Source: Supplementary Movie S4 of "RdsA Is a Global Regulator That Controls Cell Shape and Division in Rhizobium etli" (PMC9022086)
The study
The authors examine RHE_PE00024 (rdsA), an essential gene of the rod-shaped soil bacterium Rhizobium etli that encodes a predicted hybrid histidine kinase. In strain cKD24 the gene is under a cumate-inducible promoter, so without cumate little of it is expressed. Related rhizobia normally elongate from one end, the new pole made at the last division; the other end, the old pole, does not grow.

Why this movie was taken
It follows living cKD24 cells to track growth and division. Cells were grown in PY medium for 9 h, then placed on a 1% agarose pad in MMY medium at 30°C, without inducer. Single DIC (transmitted light) view, no fluorescent marker; 100X objective, one image every 10 min, stated interval 0:00 to 4:30 h. No scale is stated for the movie. The authors add coloured arrows marking sites on a cell, including its poles; a printed caption fills the lower part of the frame.

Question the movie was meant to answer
How do these cells grow and divide over time, and where on the cell does growth take place?

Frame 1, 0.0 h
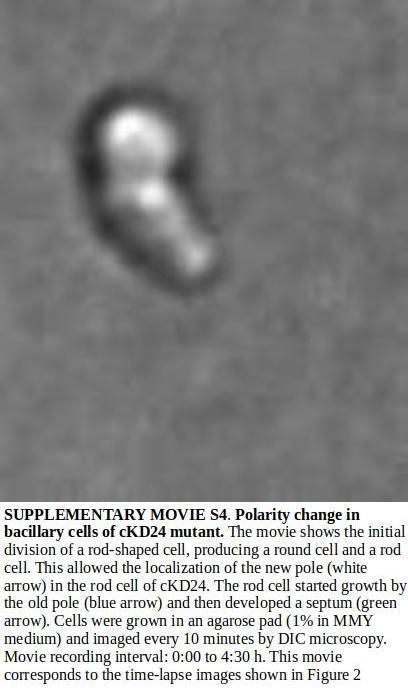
This is a single *Rhizobium etli* cell close to dividing into two unlike daughters. Its shape is held by a peptidoglycan wall, so where new wall is inserted decides where the cell lengthens. Related rhizobia add wall at the new pole made by the last division and later shift synthesis to mid-cell, where FtsZ-guided machinery builds the septum; the old pole stays inert. RdsA, a predicted hybrid histidine kinase, probably feeds into a phosphorelay, and what it controls is the question here. With no cumate, cKD24 makes little of it, and after 9 h in PY existing protein has presumably been diluted by growth.

The cell has already lost the symmetry of a normal rod: one half is swollen and nearly round, the other remains a narrower, tapering rod, and a waist pinches in between them, more deeply on one flank. The swelling suggests wall being added without proper polar confinement, though a weakened wall could also bulge. DIC cannot show whether the septum is closed. The waist matters because it will become the new pole of each daughter, making the rod's far tip its old pole. The caption says the rod will grow from that old pole; this frame alone cannot show growth.

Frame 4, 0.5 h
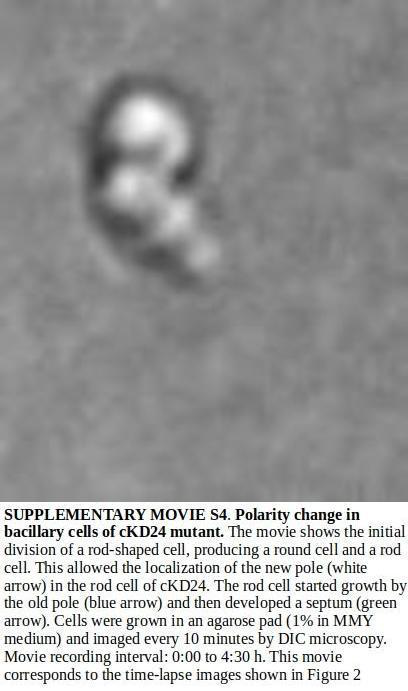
The cell is carrying its division forward at the waist, while neither half has clearly lengthened. A dark band now crosses most of the junction between the swollen half and the rod. It was faint early on and sharpened through the second half of the interval, starting from the flank that had been less pinched. A bright link persists on the other flank, so separation looks uneven and probably incomplete, though DIC cannot tell a narrow cytoplasmic bridge from two closed cells still touching. Septal wall synthesis and trimming by hydrolases probably drive this, which suggests the division machinery still works with little RdsA.

The swollen half stays round, as expected if its wall growth is not confined to a pole. The rod's interior now looks beaded, perhaps from storage granules such as polyhydroxybutyrate or from a slight tilt or focus change; these beads are not evidence of extra septa. The rod's far, old pole shows no convincing extension yet.

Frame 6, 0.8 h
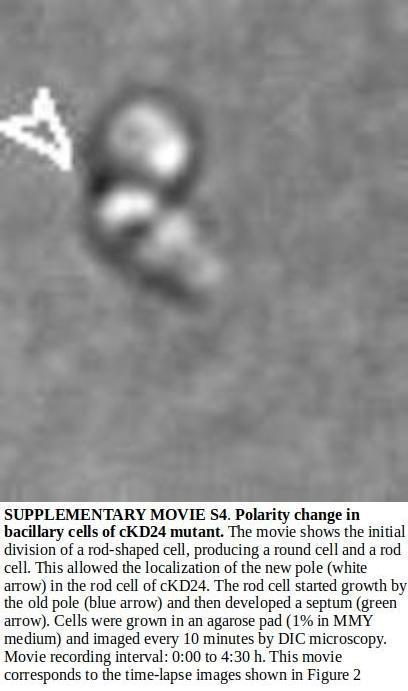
The cell appears to be finishing its division, giving a round daughter and a short rod that still touch. The bright link left on one flank at 0.5 h thins by 0.7 h and is gone by 0.8 h, when a continuous dark boundary separates the two. The septum has probably closed along its last open side, with hydrolases splitting the shared wall, although DIC cannot prove that the cytoplasms are sealed apart. The authors now mark this junction as the rod's new pole, where the rod ends in a sharper, curved edge, as expected of a freshly built cap.

This fixes the rod's polarity: its far, tapered tip is the old pole. In related rhizobia, growth would resume at or near the new pole. Neither end has measurably extended yet; both daughters have moved together, so the tip's displacement is drift rather than growth. Low RdsA has therefore not blocked this division, but its products are strikingly unequal in shape.

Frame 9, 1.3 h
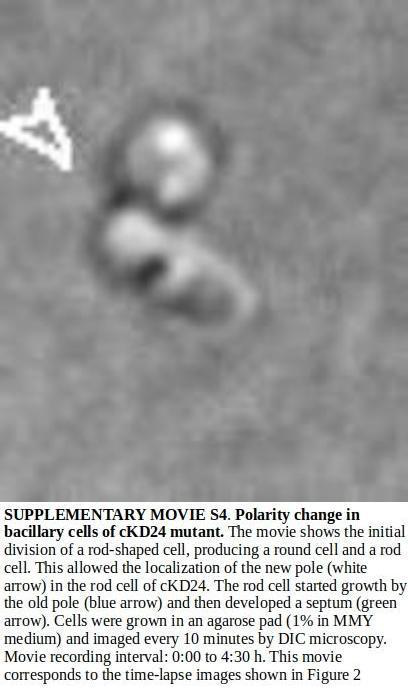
The rod daughter may be starting to elongate, but this interval cannot separate growth from the rod settling into focus. Its old-pole tip appears farther from the new pole, by very roughly a sixth of the rod's length, and turns from a faint taper into a blunt, rounded cap, mostly between 1.0 and 1.3 h. Drift shared by both daughters cannot explain this. However, the old-pole half changes from a bright interior to a dark one with a bright rim over the same frames, so a change of focus or tilt could reveal a tip that was already there. The caption's claim of wall insertion at this normally inert end is therefore possible here, but not yet supported by a fixed mark on the wall.

A dark patch on one side of the rod's interior sharpens and now sets off a rounded lobe beside the new pole. It could be an early inward fold of the envelope or merely granule shading, so I would not call it a septum yet. The round daughter neither enlarges nor elongates clearly; its bright contents rearrange, perhaps through rolling or granule movement.

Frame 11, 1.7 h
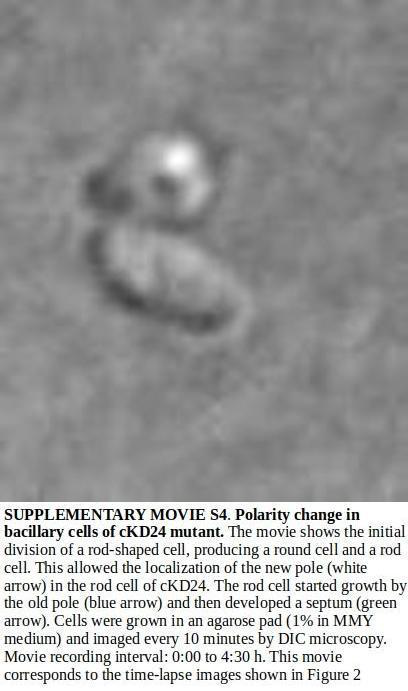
The rod daughter now resolves into a single smooth, blunt-ended cell, with no sign of a new division. The dark patch beside its new pole moves to the flank by 1.5 h and is gone by 1.7 h, taking the rounded lobe with it. A committed septum would persist and deepen, so the early inward fold I considered at 1.3 h is unlikely; shifting granules or a change of focus or tilt fits better.

The rod looks fuller, but its pole-to-pole length barely changes. Its old pole keeps the blunt cap without a further clear advance, so this interval neither strengthens nor refutes the case for old-pole growth. Slow wall insertion could be hidden by the rod settling flatter.

The round daughter stays round and touches the rod. A dark, lobed feature spreads at its flank beside the junction, and a dark spot appears inside it. These could be an envelope bulge and rearranged contents, but the simultaneous contrast change in both cells makes focus a strong alternative.

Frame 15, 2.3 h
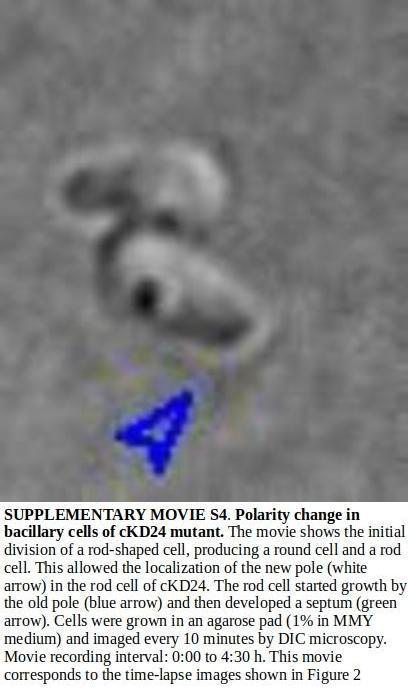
The rod daughter is at most elongating slowly, while its round sister is clearly putting out a lobe. The authors' arrow now marks the rod's old pole as the growth site. That half has become more tapered and reaches slightly farther from the new pole, mainly by 2.0 h, but the total gain is only a few per cent of the rod's length and a tilt could account for it. Old-pole wall insertion is therefore possible here, not proven.

The compact dark spot that vanished at 1.7 h is back on the rod's flank by 1.8 h, in the same new-pole half, and persists. A structure that drops out for one image and returns probably left focus rather than dissolved; it may be a granule or a local envelope indentation. It does not cross the cell, so it is not a visible septum, and it shifts somewhat toward the new pole, so it cannot serve as a fixed mark for locating growth.

The round daughter's dark flank feature steadily lengthens into a stubby protrusion. This weakens my earlier focus explanation and favours outgrowth, probably from wall synthesis concentrated at one site, although rolling could also have exposed it.

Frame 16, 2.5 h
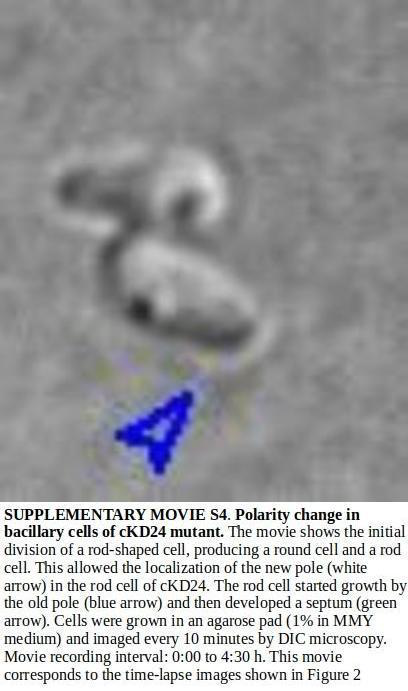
The round daughter remains the more active cell, extending its lobe slightly while its rod sister shows no clear elongation. The lobe's tip reaches marginally farther from a round body that keeps its outer edge in place. This modestly supports outgrowth over simple drift, and probably reflects wall insertion concentrated in the lobe, although rolling could still contribute.

A dark notch now reaches from the rod-facing side into the round body, where only a small spot lay against the junction before. It could be an envelope fold, a granule or part of the body tilting; it does not cross the cell, so I see no completed septum.

The rod's old pole holds its tapered shape and distance from the new pole, so this short interval adds nothing to the case for old-pole growth. Its dark spot moves sideways to the cell's edge, which fits a granule moving or the rod rolling better than a forming septum.

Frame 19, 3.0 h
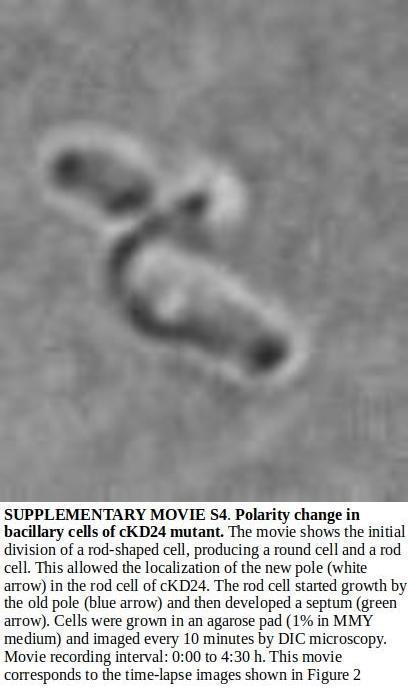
The rod daughter is now convincingly lengthening, and its round sister appears to have split off its lobe as a short, separate cell. After 2.7 h the rod gains roughly a seventh of its length. Its old-pole half stretches into a narrower extension with a rounded tip, while the broad new-pole half keeps its outline. A bright interior spot stays about the same distance from the new pole as the old pole moves away from it. That spot could move, but together these changes strengthen the case that wall is inserted at or near the old pole, the reverse of the normal pattern in related rhizobia.

The lobe remains joined to the round body through 2.8 h, then by 3.0 h both have clear facing edges and a gap. Such sudden parting suggests that a septum had already formed at the lobe's base and hydrolases released it, although tilting could sharpen the gap. The dark spot on the rod's flank has merged into the edge shading, so it was not a forming septum.

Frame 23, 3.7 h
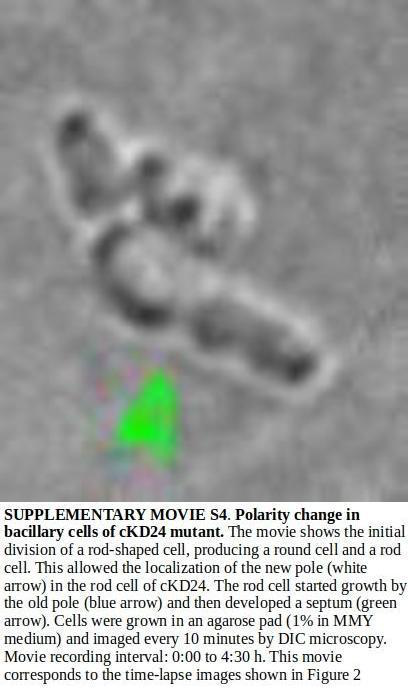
The rod daughter keeps lengthening and is now constricting to divide again, and its growth seems to change place on the way. It gains about a quarter of its length. Up to 3.3 h the broad new-pole end stays blunt while the narrower old-pole half extends into a longer cylinder, as expected of wall insertion toward the old pole. A break in one flank is visible by 3.3 h. From then on the stretch between the break and the old pole holds its length, and the further gain lies between the break and the new pole. If the break marks one site on the wall, insertion has moved away from the old pole, to the division site or the new-pole half.

The break becomes a clear waist by 3.7 h, where the authors' arrow marks the septum. FtsZ-guided wall synthesis probably drives it, but DIC cannot show whether it has closed. It separates a nearly round new-pole compartment from a narrow old-pole rod, echoing the first division's unequal shapes.

The lobe cell pivots, and by 3.5 h a dark arm runs from its base to the round sister. By 3.7 h the arm's far end is a distinct knob on the round sister, beside a fading link. The knob may be the start of a second outgrowth; a remaining wall connection is also possible, so the complete separation I inferred at 3.0 h is less certain.

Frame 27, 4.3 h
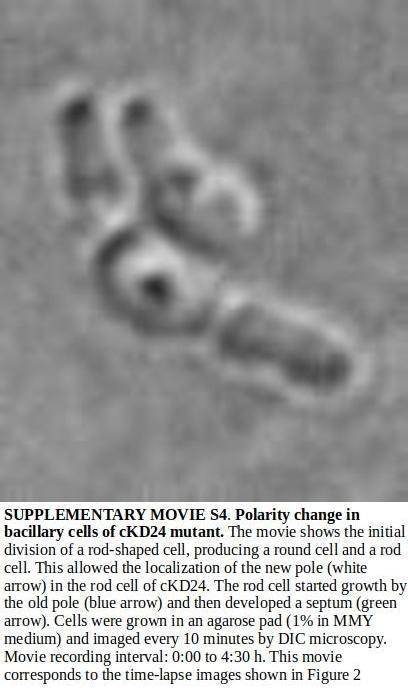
The rod daughter is finishing a second unequal division while its round sister grows another projection. The waist deepens on both flanks until a distinct boundary sets a round compartment apart from a blunt short rod, though DIC cannot show whether the septum has sealed. The pair gains roughly a tenth in length. Nearly all of this lies in the round compartment, between the new pole and the waist, while the old-pole rod keeps its length. Old-pole growth has therefore paused or nearly so. Septal wall synthesis could add to the round side, but so could poorly confined insertion, a soft wall that bulges, or some growth at the new pole, the normal site in related rhizobia. A dark spot moves from the round half's flank to its middle, so it is probably a granule or surface fold that moved, not a septum.

The knob on the round sister advances steadily into a projection beside the earlier lobe cell, which makes localized outgrowth likelier than rolling. A clear gap now separates that lobe cell from the round body, restoring the separation I doubted at 3.7 h. With little RdsA expected, these cells still grow and divide, but with disturbed shape and polarity.

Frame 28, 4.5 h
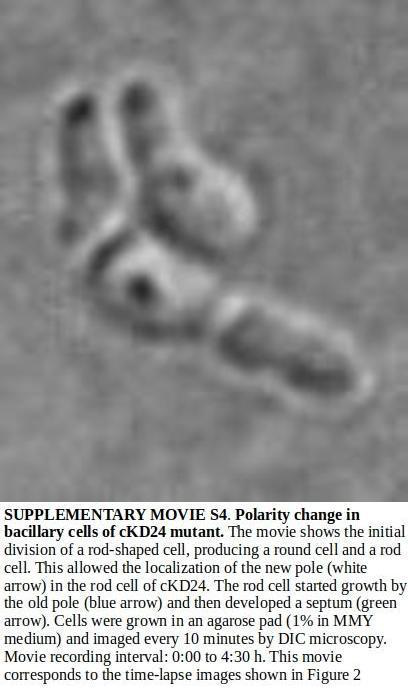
The lobe cell shed by the round sister now shows a small dark knob at its end beside the new round compartment, which makes it look very roughly a third longer than ten minutes ago. Wall insertion could hardly add that much so fast, and a faint trace of the knob was already present at 4.3 h, so an end that was out of focus has probably come into view. The narrowing before the knob could be a constriction or just shading.

The round sister's projection advances slightly and stays joined to its body, fitting continued local outgrowth. The boundary of the second division persists without visible separation. The old-pole rod lengthens at most slightly, while the round compartment becomes more oval, perhaps pressed by its neighbours.

Overall, the best evidence for growth toward the old pole remains the rod's lengthening between 2.7 and 3.3 h; the later gain falls on the new-pole side of the waist. Low RdsA accompanies misplaced growth and unequal division, but without a wall label or control here, the exact insertion site and cause remain inferred.

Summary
A rod-shaped bacterium keeps its shape by controlling where it inserts peptidoglycan. Related rhizobia build wall at the new pole, then at mid-cell for division. Here, with little RdsA expected, the cell divides by about 0.8 h into a round daughter and a short rod, whose junction becomes the rod's new pole. From 1.3 to 2.7 h the rod changes little in length. It then lengthens by about a third by 3.3 h, as its narrow old-pole half extends and its broad new-pole end keeps its outline. A break in one flank from 3.3 h becomes a distinct boundary by 4.3 h, again separating a round compartment from a rod, although DIC cannot show septum closure. During this time the old-pole rod holds its length and the round compartment enlarges. The round sister puts out a lobe from about 1.7 h, which appears as a separate cell by 3.0 h and more securely by 4.3 h. A second outgrowth starts as a knob by 3.7 h and is a long projection by 4.5 h. Growth and division machinery therefore still work, but wall insertion and cell shape look disturbed.

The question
The movie answers this partly. It clearly shows how the cells grow and divide: the first division gives a round cell and a rod (0.0 to 0.8 h), and the rod later lengthens and constricts unequally (2.7 to 4.5 h). Growth at the old pole is supported but not proven. The best evidence is from 2.7 to 3.3 h: an interior bright spot keeps its distance from the new pole up to 3.0 h while the old pole moves away. After 3.3 h nearly all the gain lies between the waist and the new pole, so old-pole growth looks temporary. The apparent gain before 1.3 h coincides with a change of focus. Without a fixed wall mark, insertion near the future septum could contribute. This is one lineage without an induced control, so low RdsA cannot be shown to be the cause. In *Sinorhizobium meliloti* lacking an amidase, about a third of cells place the growth zone at the old pole and can still divide [PMC7822825], so reversed growth is compatible with division.

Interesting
First, the round daughter sends out two successive narrow projections from the same side, near its junction with the rod (2.3, 3.7 and 4.5 h). It may keep a confined growth zone near its new pole and reproduce almost like a budding cell. I am fairly confident of the outgrowths, less so of their exact site. The authors' Movie S3 shows a round cell of this strain branching, and *Agrobacterium* depleted of its growth pole ring protein becomes round, sometimes with buds [PMC8262873]. Pulse-chase labelling with fluorescent D-amino acids would map insertion.

Second, both divisions put the round part on one side and a rod on the other, and in the second the round part carries the new pole. Unequal width alone need not be abnormal: the *R. etli* cell in Movie S1 also divides into a broad and a narrower half, but both stay elongated. If the narrow part is the newly grown one, its place at the old pole would fit reversed growth. With two events, confidence is low; tracking many lineages, with and without cumate, would test it.

Third, a compact dark spot recurs in the rod's new-pole half and shifts position, dropping out of view at times (1.3, 2.3 and 4.5 h). It could be a granule or an envelope fold; I am unsure which. Nile red staining and a membrane dye, or cryo-electron tomography, would distinguish them.

